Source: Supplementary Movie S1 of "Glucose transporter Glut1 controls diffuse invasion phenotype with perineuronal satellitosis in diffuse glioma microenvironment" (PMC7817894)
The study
The authors made a mouse glioma line, IG27, by putting a histone H3.3 K27M plasmid into OS3 cells (SV40-immortalised glial cells from newborn mice). They use it to study how glioma cells invade brain tissue and relate to neurons and vessels. OS3 cells carrying an empty vector are the control, called WT.

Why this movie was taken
It is the control co-culture, labelled "WT cells + neurons"; a companion movie shows IG27 cells. Primary neurons from newborn wild-type mice were cultured until they formed aggregates, then WT cells were added. Single panel, grey-scale transmitted light (looks like phase contrast), no fluorescent marker, so cell types are not colour-coded. The text describes 48 h of time-lapse imaging; the printed clock runs from about -8 h to 44 h 30 min in the usable frames. What time zero marks is not stated. The frame interval and the length of the black scale bar are not given for the movie.

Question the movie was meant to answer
How do WT glial cells move and behave over time in a dish with neurons and neuronal aggregates?

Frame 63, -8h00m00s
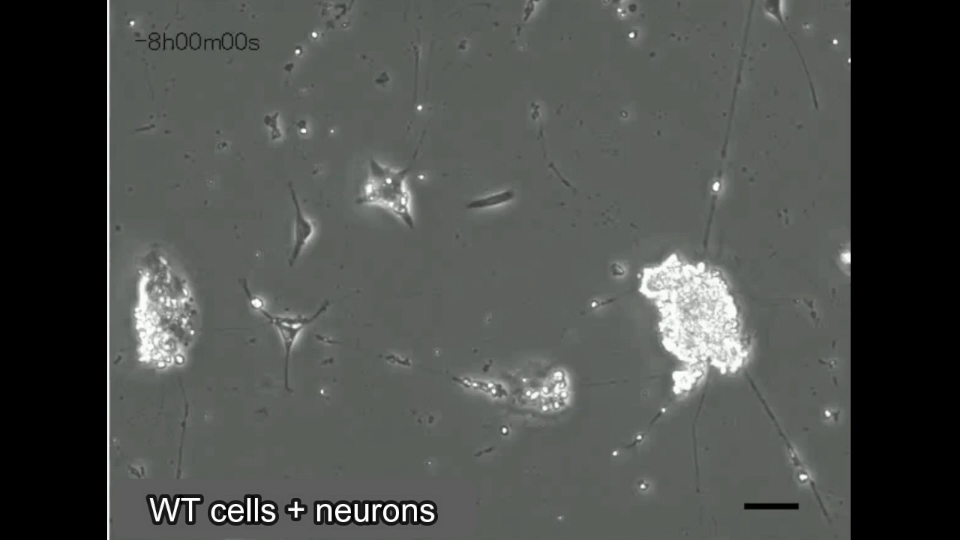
The neurons here have gathered into tight clusters and wired out from them, while a few flattened cells sit singly on the dish between the clusters. Dissociated newborn neurons commonly cohere through adhesion molecules, and their growth cones pull out axons and dendrites by actin-driven advance and microtubule assembly. The largest aggregate fits this: its rounded somata pile up thickly enough to be highly refractile, and thin, fairly straight neurites radiate from it across otherwise open substrate. Small bright bodies sit along several of these processes; they could be migrating neurons, varicosities or dead cells, which one frame cannot separate. Two smaller aggregates look looser and more granular, perhaps because they are thinner or less healthy.

Four cells between the clusters are probably added WT glia: a thin rod-shaped cell, a three-armed cell, a short crescent-shaped cell and a granule-filled one with pointed arms that looks like a small upper cluster. The authors' tracking movie of this field follows these four under its WT label from -8h, each with a single marker, although without a stain glia carried over from the brain preparation cannot be excluded. They are sparse and separate from the large aggregate. The experiment now asks whether immortalised glia lacking the H3.3 K27M construct wander freely, follow neurites, or gather on the neuronal clusters, giving the baseline against which IG27 behaviour is judged.

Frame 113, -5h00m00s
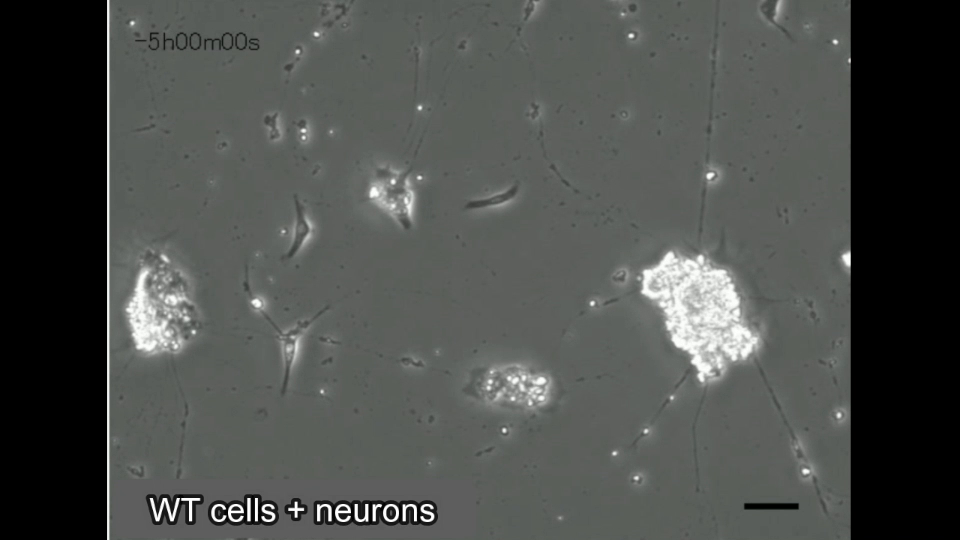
The neuronal clusters are tightening, probably as actomyosin contraction and cell-cell adhesion minimise their free edge. The middle, granular cluster steadily draws in its tapered tail and becomes a compact oval, while the large aggregate pulls its lower lobe into the main mass. Such coordinated reshaping argues against the middle cluster being simply dead, though some of its cells may be unhealthy.

As the middle cluster's edge withdraws from the large aggregate, the fine neurite between them stays nearly straight until about -6h30m, then becomes wavy and leaves only a short remnant. It probably lost an attachment and its tension, then retracted, although it may also have slipped out of focus. Meanwhile, short new processes fringe the large aggregate, so outgrowth continues.

The isolated cells mostly reshape in place: the small upper cluster withdraws arms, the crescent-shaped cell lengthens and bends, and the three-armed one shifts its body into its lower arm. A cell above the large aggregate, barely in view at first, retracts a long process by -6h30m. None has joined the large aggregate.

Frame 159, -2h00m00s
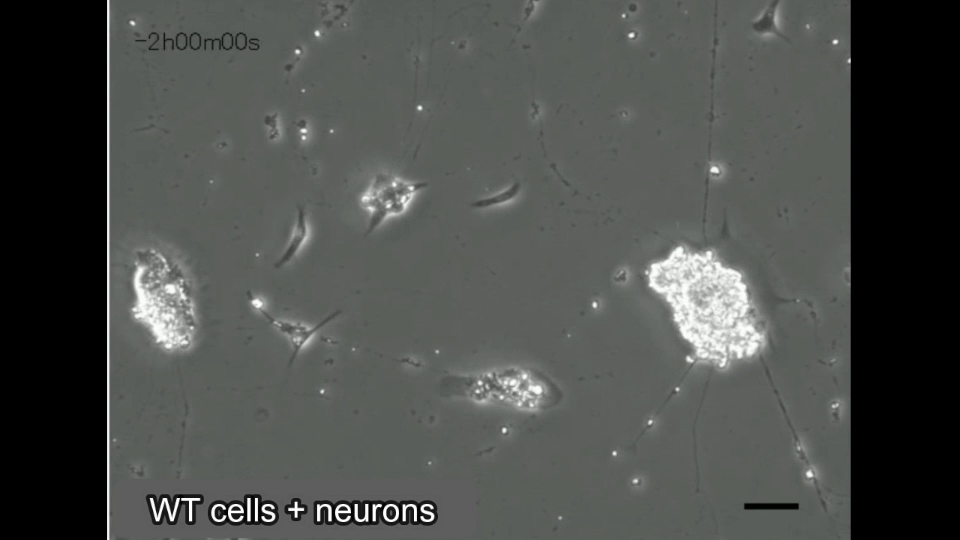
The large aggregate finishes drawing in its lower lobe, mainly between -4h30m and -4h00m; this rapid step suggests that an anchorage gave way under contractile tension. Its left neurite also retracts into the mass but leaves its bright body behind, so that body was probably stuck to the dish. Another bright body arrives at the aggregate's edge beside the lower-left neurite by -2h30m, but it apparently covers almost two scale-bar lengths between -4h00m and -3h30m and lies off the neurite's line, while the two bodies on the neurite keep their places. It is therefore probably drifting debris or a loose cell that then stuck, rather than a neuron migrating along the process.

The middle cluster now pushes thin, flat margins out from both ends, and the small upper cluster sprouts pointed arms in new directions. I earlier read the middle cluster simply as tightening neurons; it more likely contains spreading adherent cells, perhaps glia, beneath or among granular cells or debris.

The three-armed cell returns its body to the branch point as its lower arm thins. The isolated cells still mostly remodel locally, and none contacts the large aggregate.

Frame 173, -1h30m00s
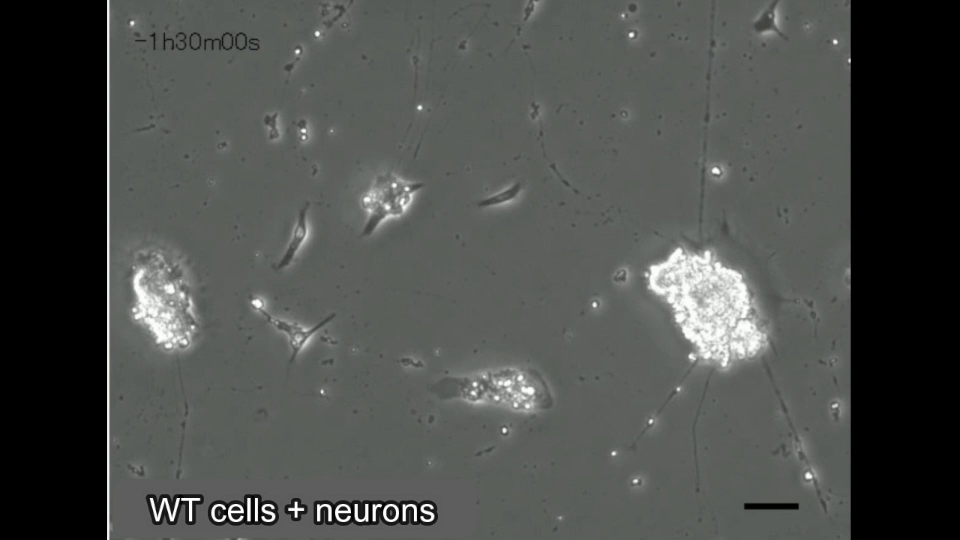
The middle cluster now behaves like a polarised, crawling unit: its margin away from the large aggregate reaches farther out while the opposite margin pulls in, and some of its granules spread along it. Actin-driven protrusion at one end with actomyosin retraction at the other would do this, which strengthens the idea that adherent cells, perhaps glia, carry the granular material. The small upper cluster similarly thickens and extends its lower arm. The left cluster's upper end looks flatter and less refractile, perhaps from cells spreading, but a slight focus shift may exaggerate this.

The long neurite above the large aggregate shifts sideways as a nearly straight line, while the bright body beside it does not follow. The neurite is therefore probably under tension with few attachments to the dish, and that body is not firmly bound to it.

The crescent-shaped cell shortens from one end and the three-armed cell draws in its upper arm, so the isolated cells still mostly reshape locally, without reaching the large aggregate.

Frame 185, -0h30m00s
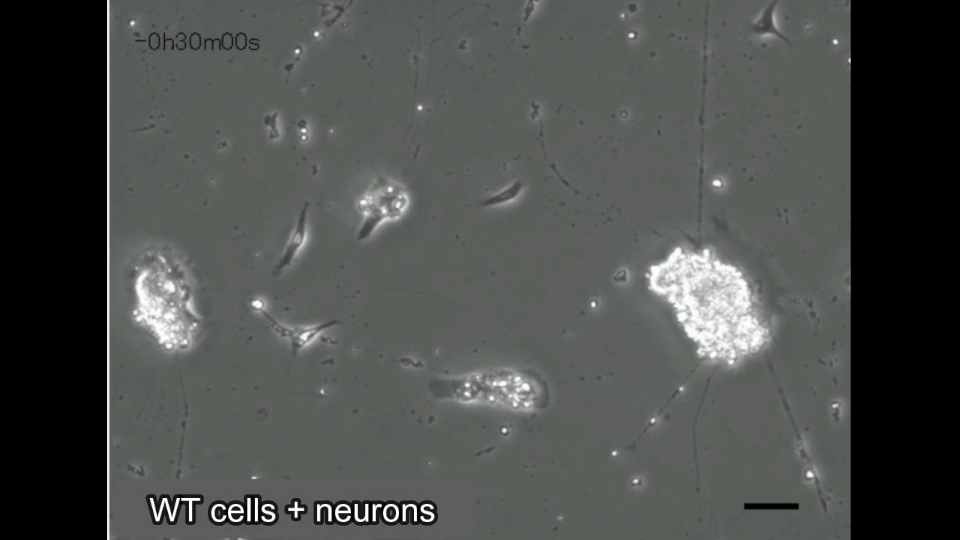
The adherent cells keep cycling between protrusion and retraction, and the small upper cluster shows this best. It withdraws its pointed right arm by -1h00m and rounds up, leaving one blunt lower arm. Actin-based arms that fail to form firm adhesions are usually pulled back by myosin, so it was probably probing the dish in several directions and has kept only one.

The middle cluster's crawl has slowed. Its far margin holds its place and squares off while the margin nearer the large aggregate pulls in slightly, so contraction now outpaces protrusion; whether it will hold this polarity is unclear.

The large aggregate's somata barely move, but its base has begun to spread: the dark pointed process beside the long neurite flattens into a patch, and a thin, feathery sheet fills in along the upper right flank from about -1h30m. Actin-driven lamellae of basal glia, or broad neuronal growth cones, could do this. The long neurite still slides sideways and stays straight, supporting tension with few attachments. The three-armed cell swings its right arm and shortens its lower one. No isolated cell approaches the large aggregate, so recruitment is still not seen.

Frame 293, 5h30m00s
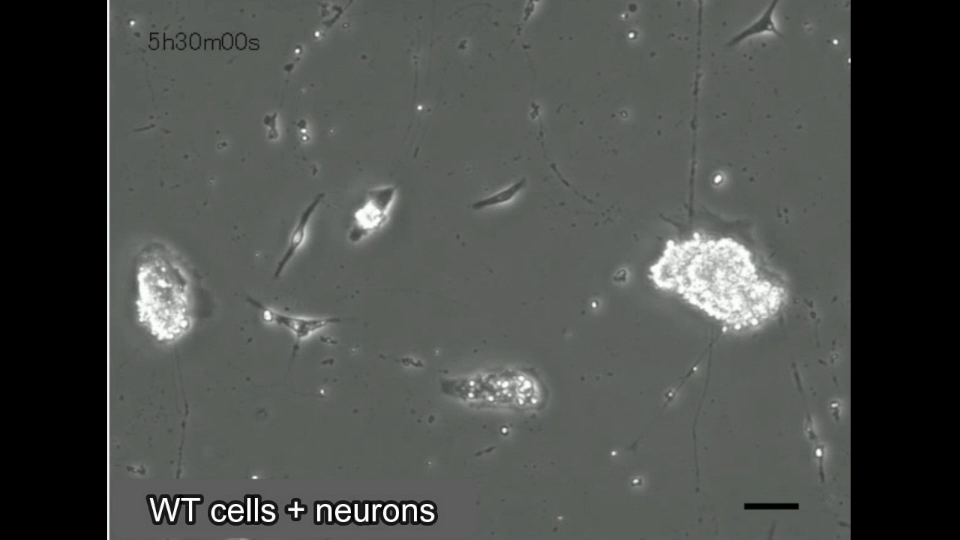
The large aggregate is being hauled over the dish, probably by adherent cells at its base. The sheet along its upper-right margin broadens and ruffles from about 0h30m, while the rounded somata pull up from the opposite side and the whole mass tilts, its centre shifting by about half a scale-bar length, mostly before 3h30m. Actin-driven spreading on one side with contraction on the other would explain this; whether the sheet is glia or broad neuronal growth cones is unresolved.

Two bodies on the lower-left neurite shift toward the aggregate together while it moves, then nearly stop when it does, so they are probably towed with the neurite rather than migrating. The lower-right neurite thins near the aggregate into a fine thread between darker segments, perhaps stretched or losing bundled fibres.

The small upper cluster did not keep its single direction: it pushes out a forked opposite arm by 2h30m, becomes bipolar and gathers its granules centrally. The middle cluster's leading margin withdraws, so its crawl has stalled. Isolated cells still have not joined the large aggregate.

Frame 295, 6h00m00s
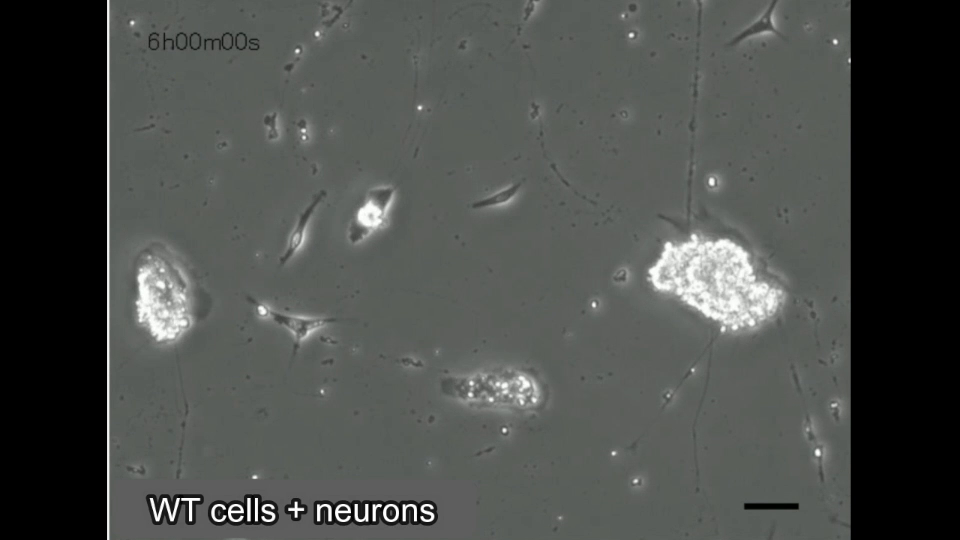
The sheet spreading from the base of the large aggregate has switched from advancing to partly folding back. Its broad ruffled edge draws in along the upper-right side, leaving a narrower margin and short points beside the long neurite, while the pointed process on the other side of that neurite darkens and thickens. Myosin pulling on weakly adherent lamella, leaving its firmer attachments as spikes, would do this. The somata barely shift and the two bodies on the lower-left neurite hardly move, so hauling has nearly paused. This fits the sheet supplying the traction, but does not prove it.

The left cluster shows a clearer flat rim at its upper end and a more distinct thin lobe on its inner side, probably adherent cells spreading beneath the rounded ones.

The rod-shaped cell retracts its lower tip and thickens at the upper end, without much net travel yet. A bright body moves outward along the three-armed cell's upper arm. No isolated cell reaches the large aggregate.

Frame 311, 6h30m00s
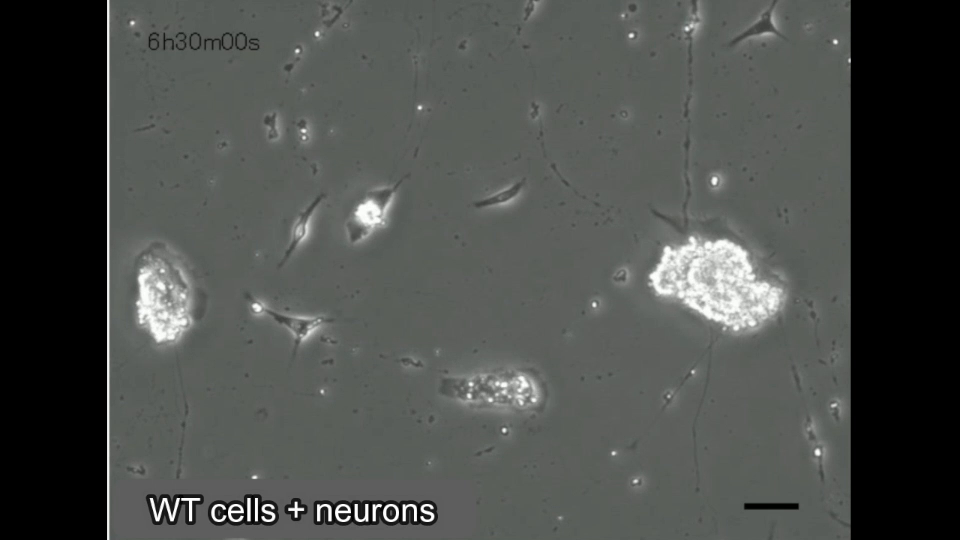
The long neurite above the large aggregate has suddenly lost tension. Its shaft was straight at 6h00m and is now wavy along most of its visible length, thicker and more beaded, and a bright body with small companions and crooked material has appeared on its far stretch. A distal attachment out of view has probably slipped, letting the process recoil and draw this material inward; a cell moving along the neurite remains possible, but would not by itself make the shaft wavy. At the base, the dark pointed process lengthens while the somata stay almost still, so hauling remains paused.

The rod-shaped cell shifts its swollen cell body toward its upper end as the lower end thins to a trailing tip, as when myosin and microtubule motors pull the nucleus forward. The small upper cluster sends out a fresh pointed arm from its upper corner. The left cluster's inner lobe draws in, and the bright body on the three-armed cell moves farther outward. No isolated cell joins the large aggregate.

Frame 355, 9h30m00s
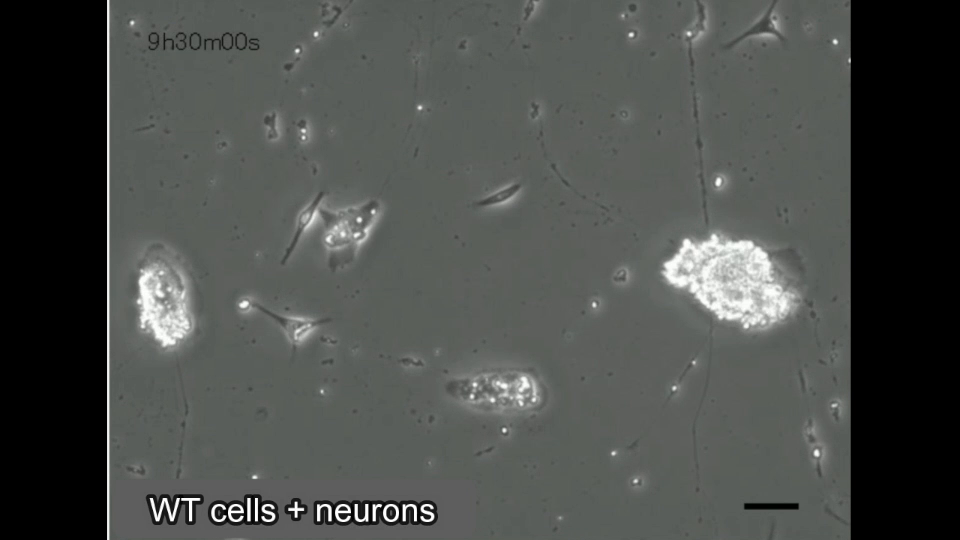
The adherent cells under the large aggregate have changed direction, and the aggregate is moving again. The dark pointed process beside the long neurite and the nearby ruffles withdraw by about 8h. A new thin sheet then spreads from the right shoulder, and the somata drift steadily toward that side. Motion following the new lamella strengthens the traction idea, although sheet and somata could share another cause. The long neurite swings with its base and straightens while its far bright body hardly moves, so tension has probably returned. The two bodies on the lower-left neurite are drawn in together, again suggesting towing.

The small upper cluster flattens, mainly from 7h30m to 8h30m: it loses its long upper arm, spreads broad margins and scatters its compact granular core, as expected if adherent cells carry the granules. It spreads up to the rod-shaped cell, apparently touching it, while that cell's body advances toward its upper tip. No isolated cell reaches the large aggregate.

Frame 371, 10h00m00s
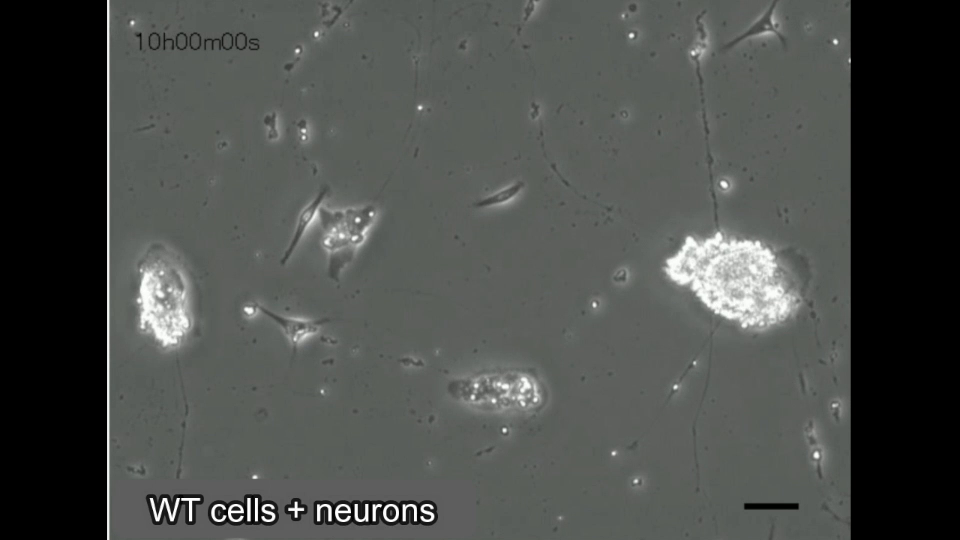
The adherent sheet under the large aggregate keeps its new heading: its thin margin fills out and rounds along the right shoulder, while the somata's opposite tip pulls in slightly after it. The attachment of the long neurite swings farther the same way, and now the bright body on its far stretch comes along, moving toward the aggregate by about a third of a scale-bar length. The crooked process beyond it is now wholly in view and ends freely. Earlier that body stayed put as tension returned, so its anchorage has probably given way and it is being towed; active migration along the neurite is less likely. The free-looking body beside the neurite shifts slightly the same way, so it may be loosely tethered after all.

The small upper cluster redirects its spreading, drawing out its lower margin into a point as its right arm shortens and its granules separate further. The rod-shaped cell extends its upper tip alongside it. The three-armed cell's upper arm brings its terminal body back a little. No isolated cell joins the large aggregate.

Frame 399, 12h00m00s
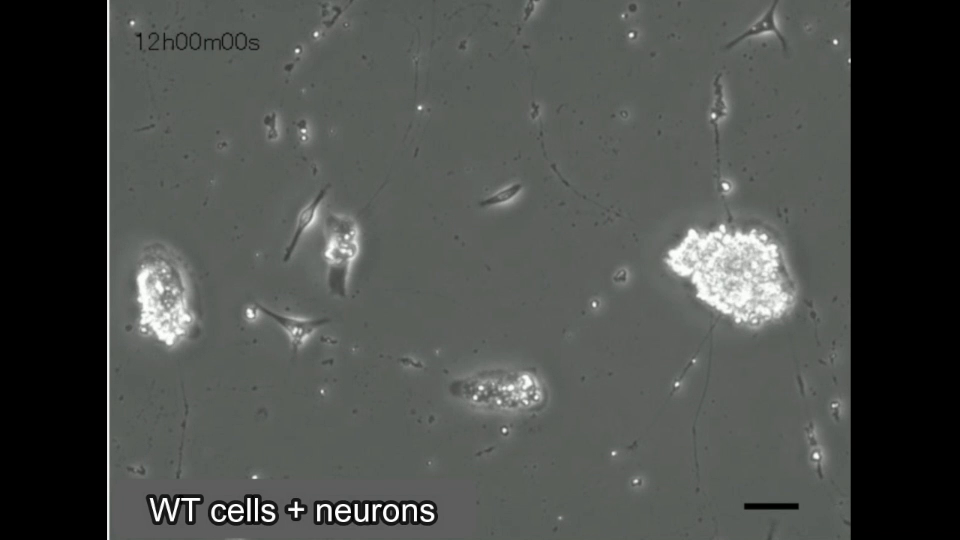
The long neurite above the large aggregate is retracting with its far end free of the dish. Its distal bright body and crooked mass travel more than one scale-bar length toward the aggregate in these two hours, with no process visible beyond them, while the shaft stays fairly straight. A cell crawling along the neurite should leave neurite behind it, so this favours cargo towed by, or bunched at, a retracting end; actomyosin contraction and microtubule loss probably drive it. The body beside the neurite hops back and forth but gains little ground as the shaft swings onto it, so it is not being towed along yet, although a loose tether remains possible.

The lamella on the aggregate's right shoulder withdraws, mainly after 11h, leaving a thin rim, while the somata above it round up toward the neurite. Protrusion there has given way to contraction.

The small upper cluster loses its right arm and narrows, with a flat lobe extending from its lower end and its granules gathered behind, as in a newly polarised adherent cell. Isolated cells reshape only slightly, and none reaches the large aggregate.

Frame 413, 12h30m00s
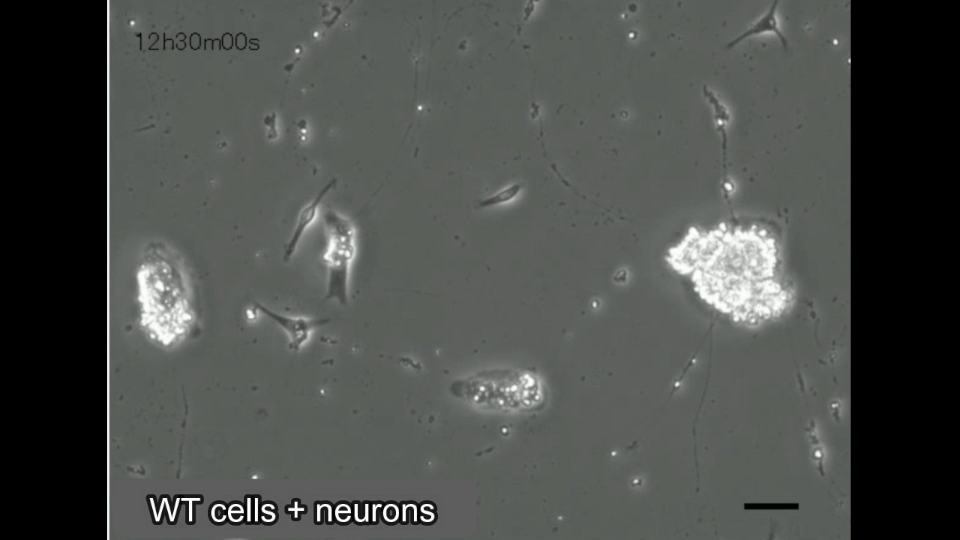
The adherent base and the piled somata of the large aggregate are now pulling it into two lobes. The somata draw in along the upper part of the right flank, cutting a notch above a lower right lobe that stays out, while the thin margin uncovered at the upper right shoulder stands out more clearly. Uneven contraction between adhesions, with the lower lobe still anchored, would do this; the margin may be newly spread or simply exposed.

The long neurite keeps shortening: its distal bright body comes nearer the aggregate, and the crooked mass beyond it swings sideways as it is drawn in. A free end that pivots supports towed or bunched material over a cell crawling along an intact process.

The small upper cluster narrows at its upper end as its lower lobe lengthens and splits into two points, so its polarity persists but its front is dividing. The rod-shaped cell extends its upper tip, and the three-armed cell shortens its lower arm. No isolated cell joins the large aggregate.

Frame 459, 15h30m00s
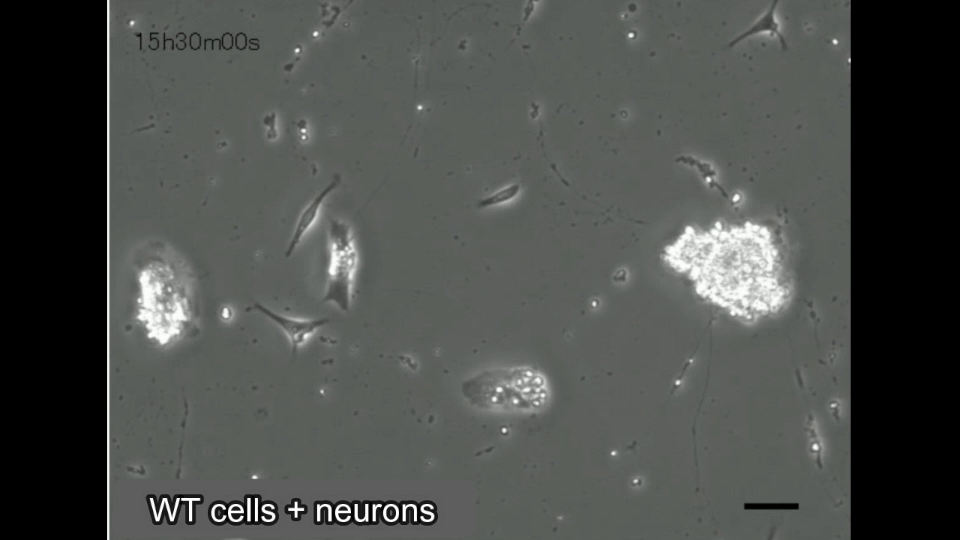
The long neurite above the large aggregate has nearly collapsed back to its base. Its shaft shortens until 14h, then its free end swings over between 14h and 14h30, as expected once the distal process has no hold on the dish. The bright body near its base, stationary earlier, now moves toward the aggregate, so it has probably stuck to the shaft.

The two-lobed shape proves temporary: the notch persists to 15h, then mostly fills in by 15h30, probably as cohesion and contraction pull the lobes together. In the left cluster, the granular cells draw to one side and uncover a wider flat margin, consistent with an adherent sheet beneath. The middle cluster reverses its earlier crawl, withdrawing its far edge and shifting slightly toward the large aggregate with granules at that end.

The three-armed cell's terminal body swings out beyond its arm tip after 15h, leaving a gap of about half a scale-bar length with a small dark bead in it. It may be detaching or hanging on a fine tether, which this frame cannot separate. No isolated cell reaches the large aggregate.

